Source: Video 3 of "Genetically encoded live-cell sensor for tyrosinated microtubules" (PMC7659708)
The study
The authors make a small protein binder (A1aY1), selected from a yeast display library against the C-terminal tail of α-tubulin ending in tyrosine. They fuse it to fluorescent proteins, express it in cultured human cells, and test whether it can be used to follow microtubules in living cells, including during treatment with microtubule-targeting drugs.

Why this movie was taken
It is the no-drug control for a set of movies in which cells are treated with nocodazole, colchicine or vincristine. U2OS cells stably express TagRFP-T_A1aY1 (the red sensor), which marks tyrosinated microtubules. Single channel, single plane, live TIRF imaging at 37°C with 5% CO2; shown in inverted grey, so labelled structures appear dark. One panel; the yellow box marks a region enlarged in a figure of the paper. The printed clock (minutes:seconds) runs from 00:00 to 10:00, with 242 frames, so about 2.5 s apart. Scale bar 5 µm.

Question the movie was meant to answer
How do the labelled microtubules behave over time in cells that receive no drug?

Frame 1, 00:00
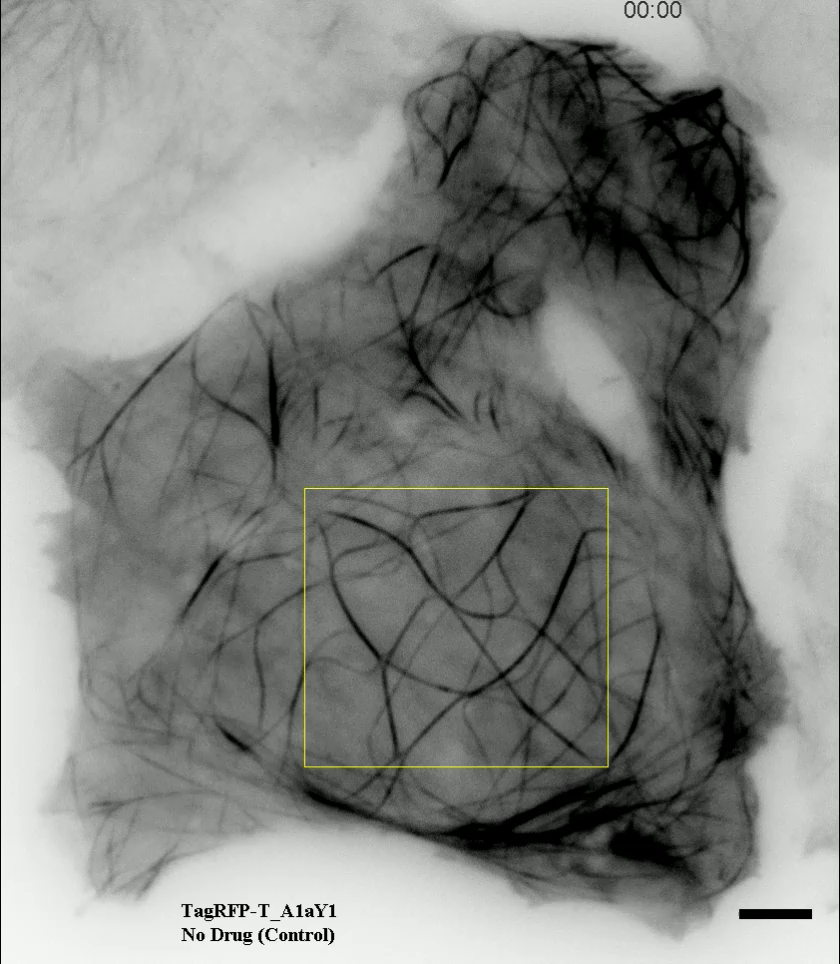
A U2OS cell maintains a network of microtubules, hollow polymers of α/β-tubulin that normally grow and shrink at their ends while motors and the actin cortex bend and move them. New tubulin carries a tyrosine at the end of α-tubulin's tail. In other work, vasohibins remove it, mainly from long-lived polymer, and tubulin tyrosine ligase restores it on soluble dimers. TagRFP-T_A1aY1 binds the tyrosinated tail, so its signal reports where that form lies near the coverslip. Without drug, the movie tests whether this network persists and keeps remodelling, the baseline for interpreting depolymerising drugs.

At the start the cell holds an extensive polymerised array. Long, curved microtubules cross one another in the boxed central region, while thick tracts follow the concave lower margin and a dense tangle fills the upper lobe. The heaviest tracts are probably bundles or closely overlapping microtubules; sensor binding might promote some bundling, but one frame cannot show that. Fainter stretches may lie higher in the evanescent field or bind less sensor. The diffuse cytoplasmic signal probably includes unbound sensor, sensor on free tubulin and out-of-focus polymer. Neighbouring cells are much fainter, probably from lower expression. Growth and shrinkage cannot yet be judged.

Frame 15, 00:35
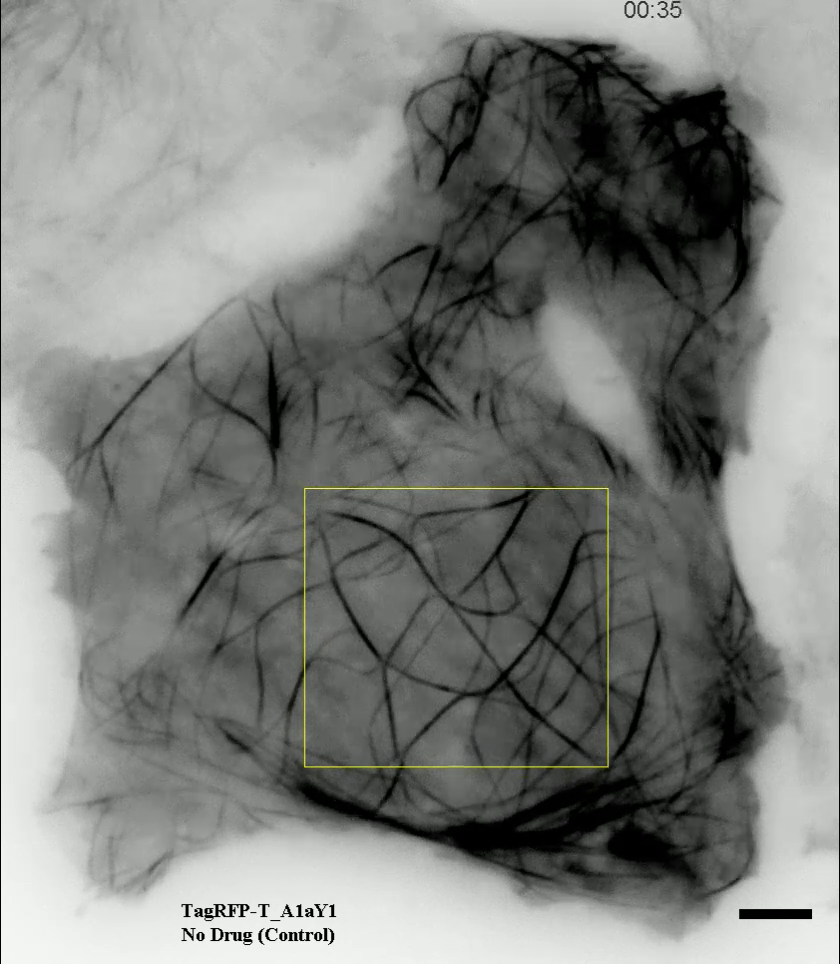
Over these 35 seconds the cell keeps its polymerised network while its finer members rearrange. The strongly labelled, curved microtubules or bundles in the boxed region keep nearly the same paths and crossings, flexing only slightly. Thinner microtubules change more: at the lower-left margin some lose visibility and others take new courses, and the short, dense tract just inside that margin thins. Around the junction below the upper lobe, short segments also shift.

In other mammalian cells, plus ends grow at roughly 5–15 µm per minute and shrink faster, so 35 seconds allows several micrometres of turnover. The heavy tracts could therefore be stable, or single microtubules could turn over unseen within bundles. For the thin ones, growth and shortening are likely, but bending or movement out of the evanescent field could look the same, since no end can be followed securely here. Persistent sensor labelling shows that tyrosinated polymer is retained, with no sign of net depolymerisation.

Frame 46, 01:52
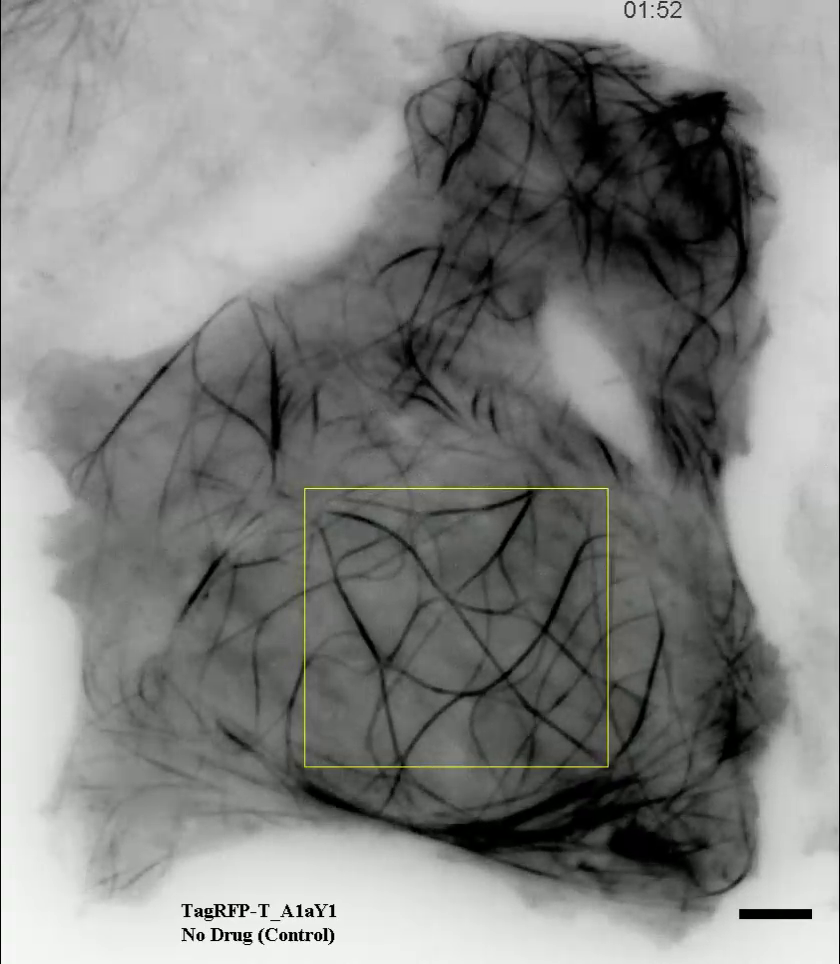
The undrugged cell keeps a persistent scaffold of microtubules while its thinner members and the base of its upper lobe continue to reorganise. Nearly two minutes into the movie, the main curved elements in the boxed region still hold their crossings, almost all lying within about 0.3 µm of their starting paths. That is long compared with the life of a typical dynamic plus end, so these elements are probably stabilised microtubules or bundles whose members turn over unseen. Their continued labelling shows that polymer can persist while retaining tyrosinated tubulin.

At the base of the upper lobe, a dense tuft resolves into two short, roughly parallel strands pointing toward the gap. Fine microtubules at the lower left become sparser at the corner, while long, thin ones appear more clearly along the adjacent margin. Beside the gap, a curved microtubule becomes prominent. Growth could explain these gains, but sliding or movement into the evanescent field remains possible. The thick tract along the lower margin is too densely labelled to show whether its members separate. Losses and gains together look like local remodelling, not wholesale disassembly.

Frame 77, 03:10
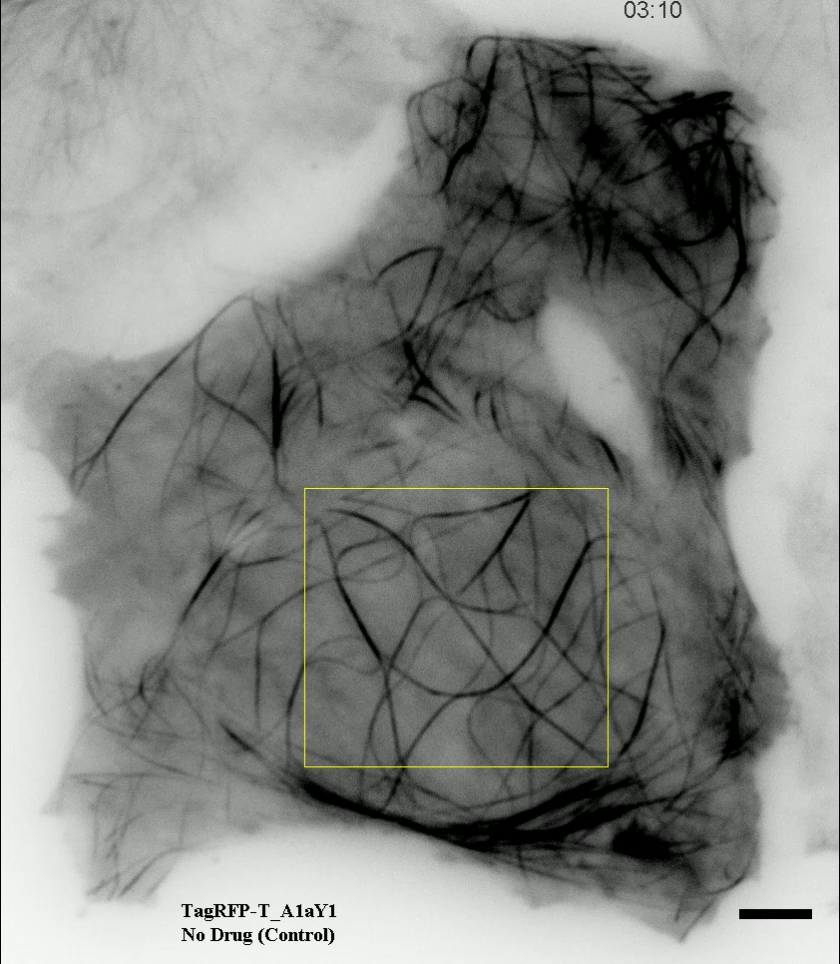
The undrugged cell keeps exploring its edges with thin microtubules, and one long strand makes a rapid, temporary excursion while the central scaffold stays put. Beside the gap, a strand already running from the junction extends some 2.5–3 µm further toward the gap's upper end between about 02:17 and 02:22, then fades from this extension by about 03:05. Plus-end growth at roughly 5–15 µm per minute is too slow for such a gain. Sliding of existing polymer, which reaches about 0.7 µm per second for stable microtubules in U2OS cells (PMC9998657), or a swing into the evanescent field fits better.

At the lower-left corner, which had looked depleted, several fine strands again reach the margin, so the earlier thinning there was local and reversible. At the opposite lower corner, the curved microtubule hugging the edge stays but dims, while straighter strands now reach the protruding tip beyond it. Dynamic instability, in which plus ends regrow after catastrophes, could explain these edge changes. The short tract below the junction becomes heavier and kinked, suggesting that motors or actin flow push microtubules together and buckle them. The boxed elements keep their crossings, strengthening the case for stabilised microtubules or bundles.

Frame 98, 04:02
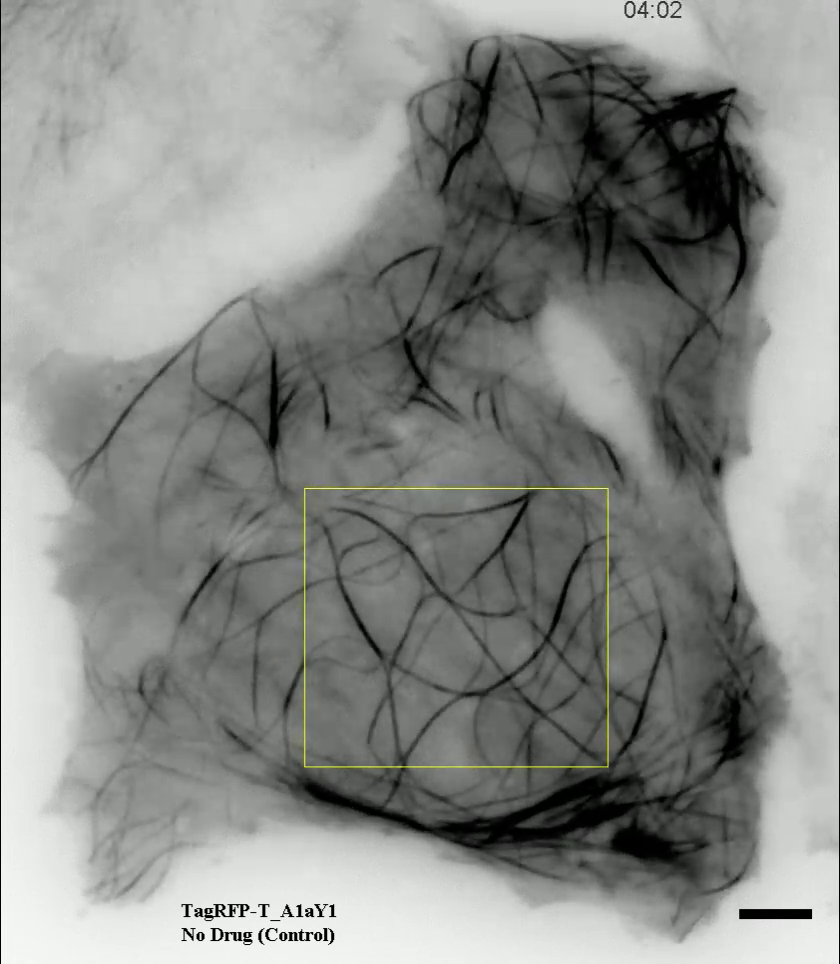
Without drug, the cell keeps its scaffold while bending and redistributing individual members. In the boxed region most long elements hold their crossings, but the strongly labelled one on the side nearest the gap, fairly straight at 03:10, gradually takes on a gentle S-shape. It bends without breaking, as expected if motors or cortical flow compress a stiff polymer held by its surroundings. The short tract below the junction does the reverse, slimming from about 0.7 to 0.5 µm and losing much of its kink, so its earlier buckling was at least partly reversible.

At the lower-left corner, the fairly straight strands give way to curved, looping ones, probably microtubules that grew against the margin and bent, or were pushed there by actin flow. At the opposite lower corner, the curved microtubule following the edge remains and labels somewhat more strongly. Near the base of the upper lobe, the star-like convergence loosens, leaving the two parallel strands beneath it more distinct.

The whole cell's signal is dimming slowly, so uniform fading of faint microtubules is not by itself evidence of polymer loss.

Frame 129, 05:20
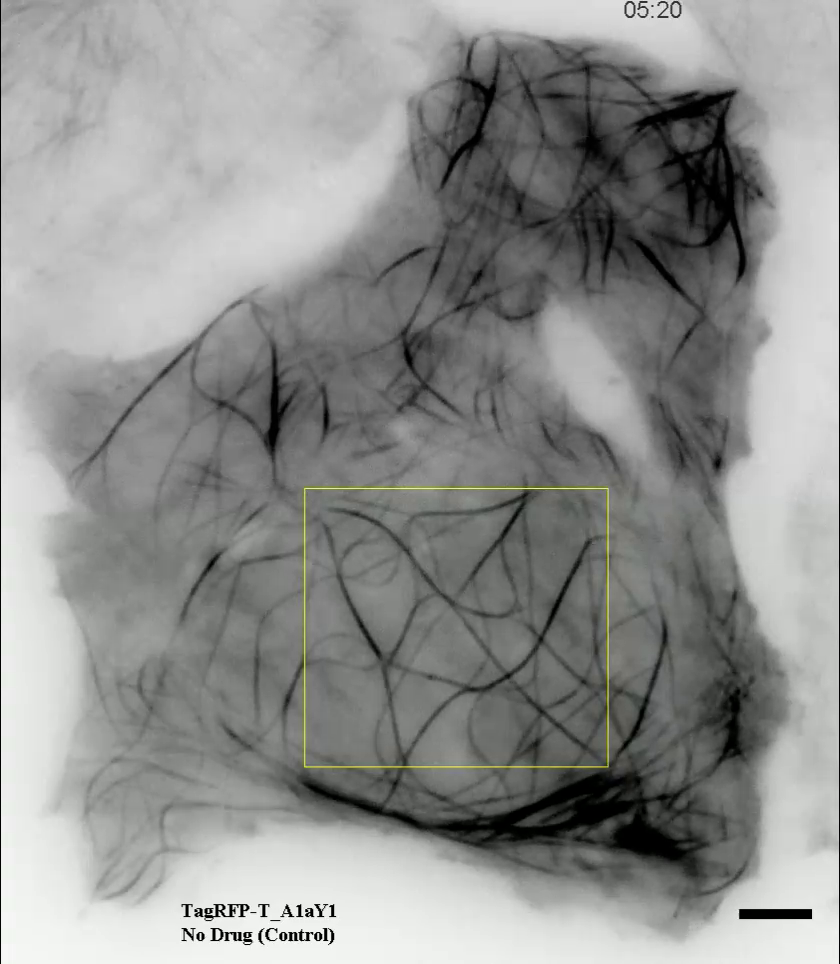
Halfway through, the undrugged cell still holds its scaffold, the mechanical strain on it appears to come and go, and the upper lobe builds a new squared hairpin. At the lobe's base, a faint bar joins the tips of the two parallel strands from about 04:30 and is clear by 05:10. A plus end that grew on and bent sharply could make this, as could a separate microtubule lying across both tips; the join cannot be resolved.

In the boxed region, the S-bend of the element nearest the gap stays pronounced until about 05:00, then largely relaxes by 05:20 while its neighbours keep their crossings. Elastic recoil after motor or cortical forces ease would fit. The tract below the junction similarly settles into a smooth curve.

At the lower-left corner, looping strands give way to long, thin microtubules, one following the lower margin and another turning sharply into the corner. Plus-end growth guided along the edge is likely, but sliding or bending could contribute. On the outer side of the upper lobe, the curved bundle loses its faint extension toward the gap, through shortening or separation of a member. The lobe's strands look more separate, but the whole cell is also dimmer, so that opening is uncertain. Tyrosinated polymer thus persists while its arrangement changes.

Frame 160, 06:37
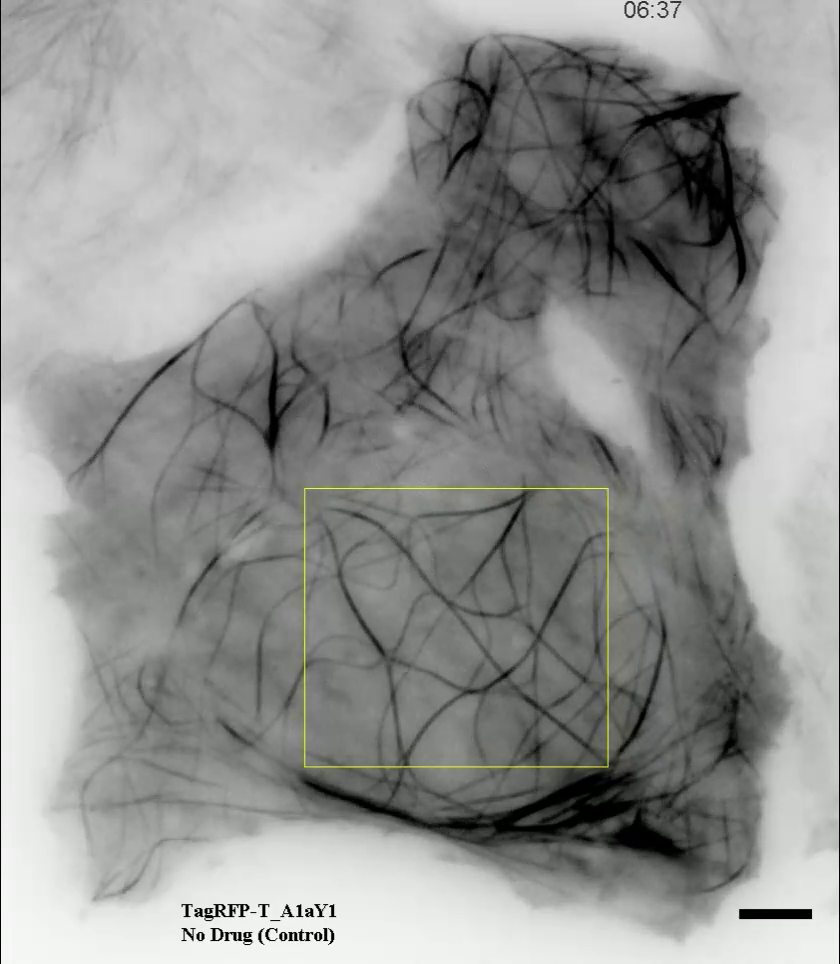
The undrugged cell goes on extending and rerouting fine microtubules while its scaffold thins in one place. At the base of the upper lobe, the squared hairpin holds its shape and its crossbar becomes more strongly labelled, so the junction of the two strands is more than a momentary contact. A short, curved spur beside one limb also thickens by about 06:00, as a growing or newly aligned microtubule could do. Within the lobe, a diagonal element becomes prominent over the same period, perhaps through bundling or movement toward the coverslip.

In the boxed region, the element nearest the gap keeps its path and crossings but loses roughly a third of its contrast between about 06:00 and 06:37. A bundle losing a member would fit, although lifting from the coverslip or sensor loss could too. At the lower-left corner, long, fairly straight strands now reach the side margin, while part of the sharply turned microtubule remains. These local gains and losses still show no net disassembly.

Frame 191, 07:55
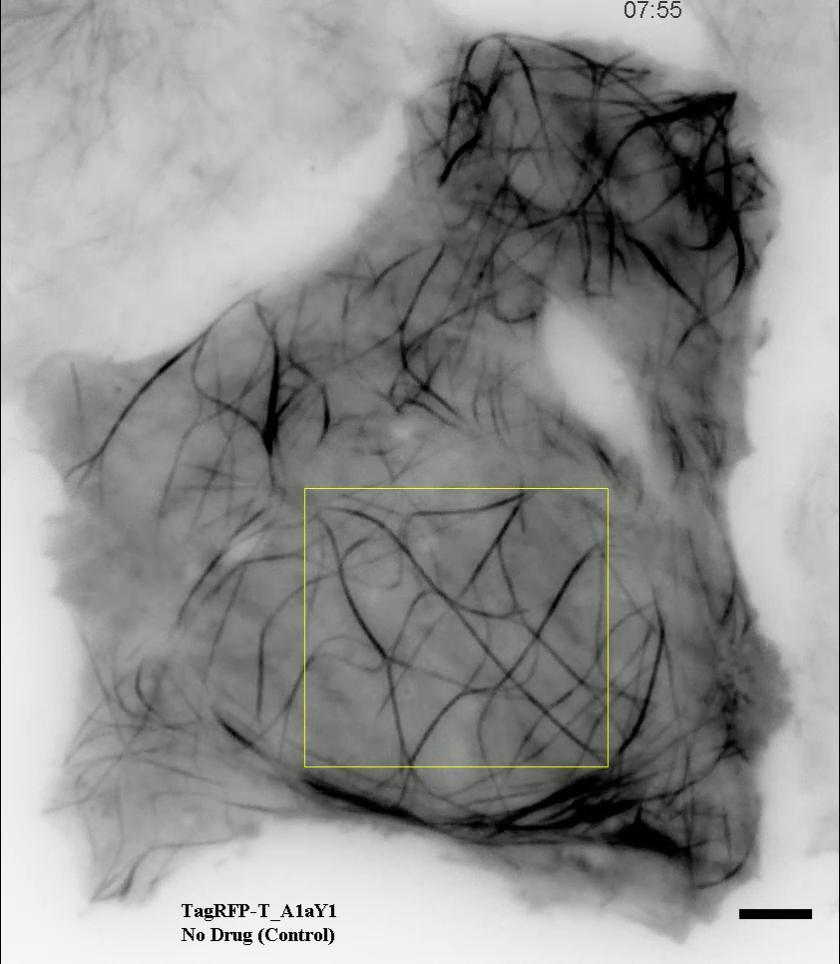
The undrugged cell keeps most of its scaffold while individual microtubules are rerouted and labelling along one long element becomes uneven. In the boxed region, the element nearest the gap straightens at its upper end and labels strongly there, while its lower continuation fades. Its dimming is therefore not uniform, so lifting from the coverslip or partial loss of a bundle member fits better than loss of the whole element.

In the upper lobe, the diagonal element becomes a nearly continuous arc reaching the outer corner by about 07:00, probably by bundling or closer contact with the coverslip. Its middle fades briefly near 07:15 and returns, faster than rebuilding the tract would suggest, so movement through the evanescent field probably contributes. The hairpin at the lobe's base persists. Near the junction, the short, heavy arc keeps its labelling but becomes more angular, while strands just below it converge into a kinked knot, as motor-driven sliding could produce.

At the lower-left corner, the long strands give way to a fan of fine ones reaching the margin, although one along the lower edge remains. Turnover remains likely, but filaments moving out of the evanescent field could contribute.

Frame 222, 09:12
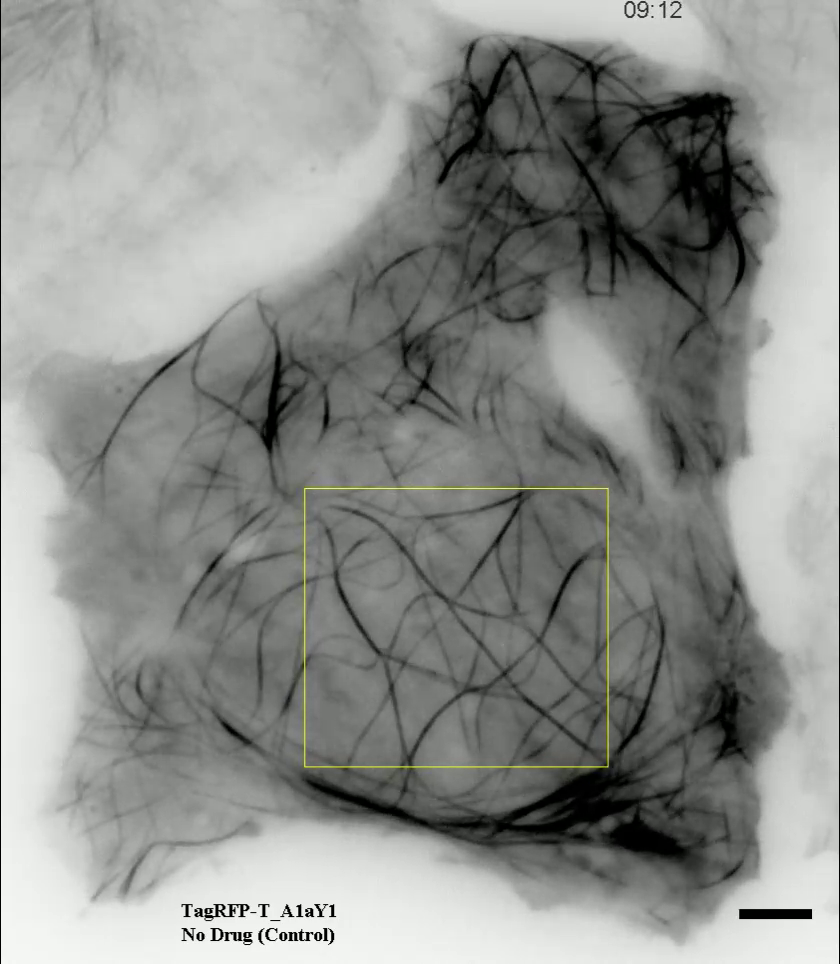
Within the upper lobe, the undrugged cell dismantles one heavy tract and assembles another in about a minute. The arc that had reached the outer corner loses its inner half between about 08:20 and 08:35. A thinner, straight element already crossing its path strengthens at the same time and lines up with the strand beside the gap. Its far end then advances about 1.6 µm between 08:37 and 09:07, close to 3 µm per minute. Plus-end growth could supply that advance. The heavy labelling along the rest suggests that existing microtubules also zipper onto it or slide along it, perhaps by motors; movement into the evanescent field could contribute. The arc was therefore a transient alignment, while the nearby hairpin persists.

Near the junction, the strand rising toward the upper lobe disappears over the same period, and the knot becomes a tangle of small loops. In the boxed region, the element nearest the gap bends into an S again with its crossings largely intact, supporting recurrent, reversible compression. Polymer remains abundant throughout, so this is reorganisation without net disassembly.

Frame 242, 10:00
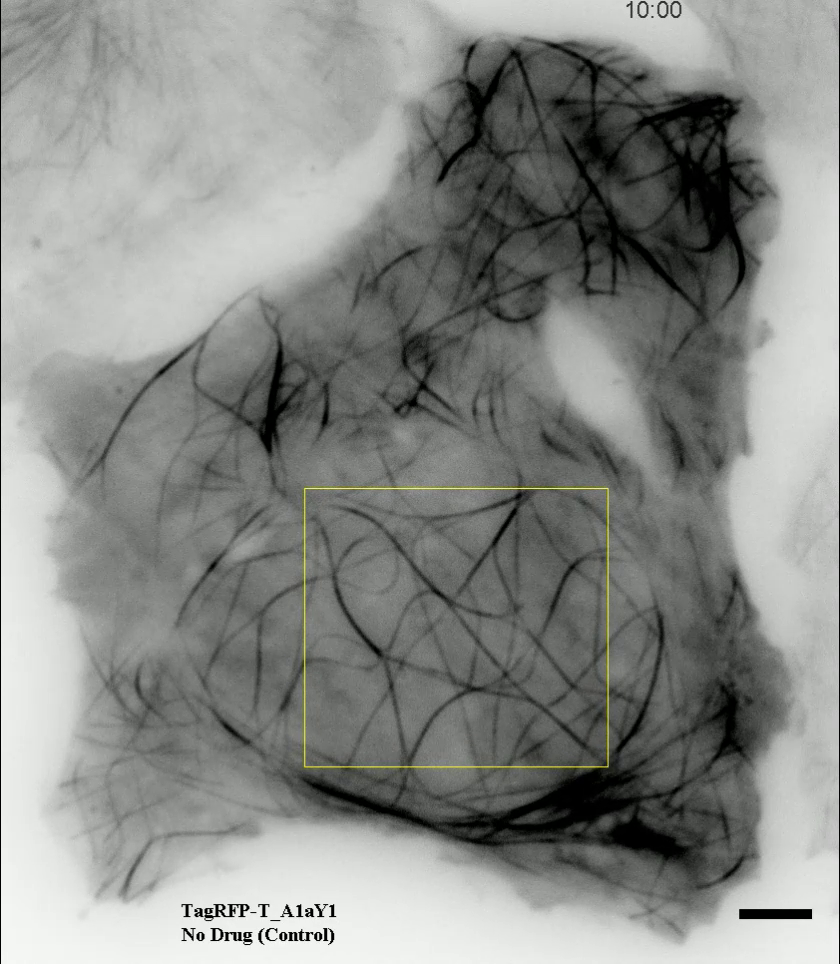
The undrugged cell ends the ten minutes with its polymerised network intact, still making small local changes. The heavy diagonal assembled in the upper lobe keeps its course, so it has already lasted longer than a brief crossing. The hairpin at the lobe's base also persists, while one limb becomes kinked and more strongly labelled from about 09:37, probably through buckling or the addition of a neighbouring microtubule. Near the junction, the tangle tightens into a small triangle closed by a short strand, as sliding or bending of existing polymer could produce.

In the boxed region, the element nearest the gap keeps its upper bend, but its middle fades toward the lower crossings. Loss of a bundle member or lifting from the coverslip could explain this; breakage is not resolved.

As a control, the cell retains abundant tyrosinated polymer and remodels it without net disassembly. Sensor binding therefore does not freeze the array, although subtler effects on dynamics would need a sensor-free comparison.

